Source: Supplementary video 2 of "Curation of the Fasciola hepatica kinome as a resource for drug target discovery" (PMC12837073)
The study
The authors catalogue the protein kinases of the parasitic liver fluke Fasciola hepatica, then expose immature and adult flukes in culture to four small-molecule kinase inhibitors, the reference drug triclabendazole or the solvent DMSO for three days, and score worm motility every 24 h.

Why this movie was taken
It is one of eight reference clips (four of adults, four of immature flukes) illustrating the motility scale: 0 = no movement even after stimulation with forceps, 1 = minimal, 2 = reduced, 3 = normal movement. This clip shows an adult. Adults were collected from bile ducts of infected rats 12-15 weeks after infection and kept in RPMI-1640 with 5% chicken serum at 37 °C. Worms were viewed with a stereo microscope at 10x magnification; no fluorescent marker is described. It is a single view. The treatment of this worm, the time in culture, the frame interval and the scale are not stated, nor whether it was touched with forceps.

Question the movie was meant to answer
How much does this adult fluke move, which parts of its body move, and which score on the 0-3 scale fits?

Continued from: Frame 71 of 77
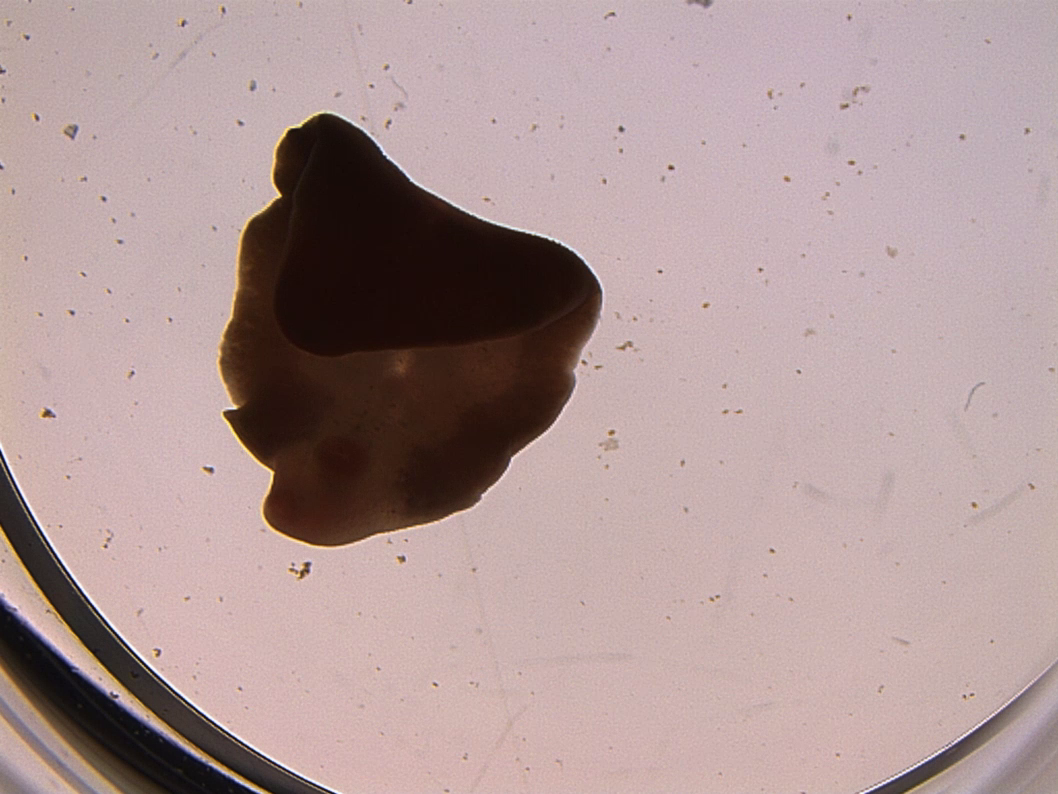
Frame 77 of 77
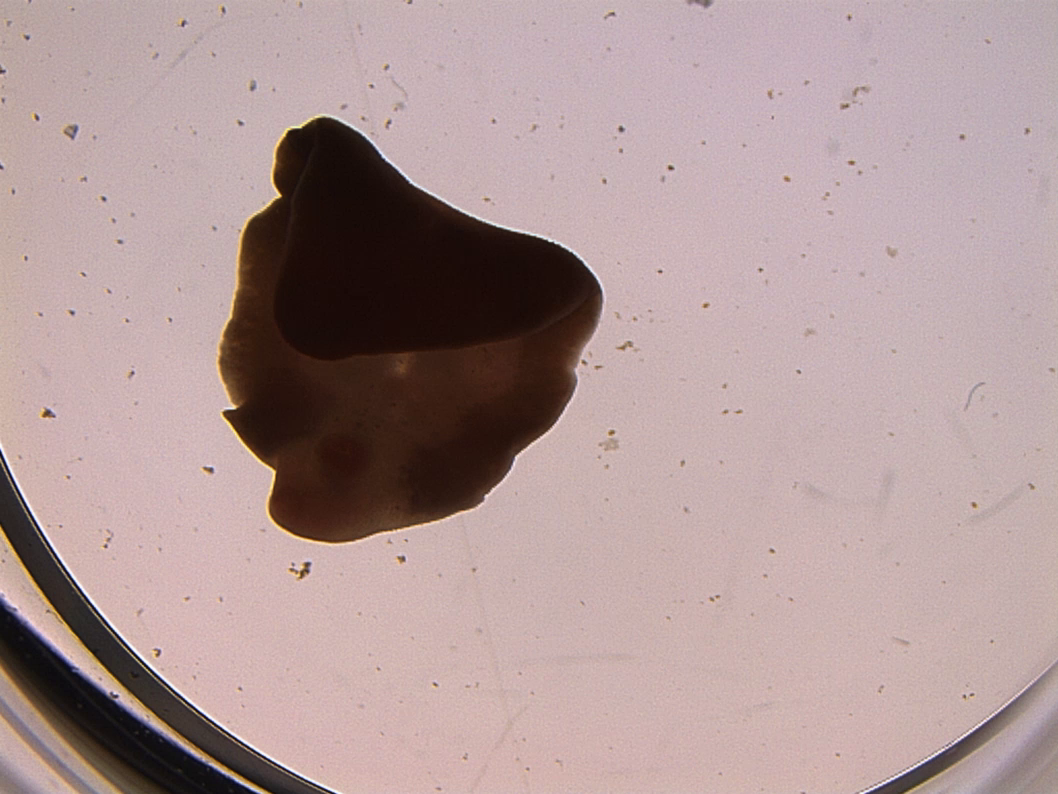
The fluke ends the clip still shortening, and the head takes part again. The cephalic cone withdraws by a little under 1% of visible body length and swings back from its notched side, gradually reversing its earlier lean. The ventral sucker shifts with it toward the fold, so the deeper tissue moves too. The folded tip draws in by nearly another 1%, and the overlying edge creeps slightly farther over the thinner half.

Longitudinal fibres on the flank opposite the notch have probably regained tension as those on the notched side relax, straightening the cone. That flank's margin moves slightly outward, perhaps as the shortening body pushes parenchyma sideways. Elastic recoil could help return the cone.

Across the clip, slow, reversing strokes at both ends make a live neuromuscular system likely and argue against score 0. Each stroke is only a few percent, without unfolding, travel or clear sucker grip, so normal motility is unlikely. The movement nevertheless exceeds that of the study's score 1 adult clip, where only the tip of the head makes an obvious movement, whereas here hind end, cone and margins all take part. Score 2, reduced motility, therefore fits best. The unknown frame interval and possible prodding leave some doubt, and the cause of the reduction remains unknown.

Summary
The adult fluke has no rigid skeleton. Its layered body-wall muscles work against deformable parenchyma, under nerve control known from other work. Over the clip, the folded worm makes one slow extend-and-retract cycle. It shortens by about 2% by frame 11, then lengthens from about frame 14 to frames 35–39 as the folded hind tip slides outward and the overlying flap uncovers thinner tissue. The head end (cephalic cone) joins by frame 31 and leans toward its notched side by frame 41. From there to frame 77 the tip returns to about its starting position. The flap's free edge swings as it returns: it passes its starting line on the notched side but falls short of it on the other. The cone retracts and, late in the clip, partly swings back.

From shortest to longest, visible length changes by roughly 9%, mostly at the hind end. The flap keeps its length while it moves, so the tissue beneath it probably stretches and shortens, though a bowed fold flattening could contribute. Circular and diagonal muscle probably drives extension, and longitudinal muscle retraction. The fluke never unfolds, travels or visibly grips with a sucker.

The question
Movement is clear: the hind tip and overlying flap move most (frames 18–41 out, 41–77 back), the cephalic cone extends and bends (31–77), and the margins on both flanks shift slightly; the rounded side of the fold stays nearly still. Reversal against stationary particles excludes score 0, provided nothing unseen moved the worm. Score 2, reduced movement, fits best. Over 30 frames the worm's outline changes by about 6% of its area on average, against about 1% in the study's score 1 adult clip, 0.3% in the dead adult and roughly 70% in the normal one, which swings and reshapes its whole body. In the score 1 clip the only obvious movement is at the tip of the head, whereas here both ends and the margins take part. The other three adult clips illustrate scores 3, 1 and 0, which leaves 2 for this one. Frame intervals are not stated for any clip, so the comparison assumes similar recording. The clip cannot show whether forceps preceded the movement, or whether a drug, culture or handling reduced it.

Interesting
First, the small pointed lobe creeps toward the fold in steps: it moves while the body shortens (frames 1–18 and about 47–73), pauses while the body extends (18–45), and never returns. This ratchet could be tonic contraction of that flank, which holds while the rest lengthens. I am confident of the pattern, but not of the cause, which could be creasing. Longer recordings with margin tracking, before and after a muscle relaxant, would test it.

Second, the two ends are out of step: the hind tip leads the extension, and the cone keeps bending (31–61) after the tip has stopped and begun to return. Local motor control could explain this, as could mechanical coupling through the fold. Confidence is low with one cycle. Tracking unfolded worms, intact or with cut nerve cords, would separate these.

Third, two rounded bodies in the head end are almost certainly the suckers: a larger disc with a central slit (ventral) and a smaller ring with a pale centre (oral, clearest at frames 31–41). The gap between them widens by nearly half from frame 22 to frame 71, even while the body as a whole shortens after frame 41. The cone in front of the ventral sucker therefore seems to turn outward and reach independently of the hind body, which looks like weak probing. The widening is seen in projection, so part may be the cone tilting into view; a side view would separate the two.

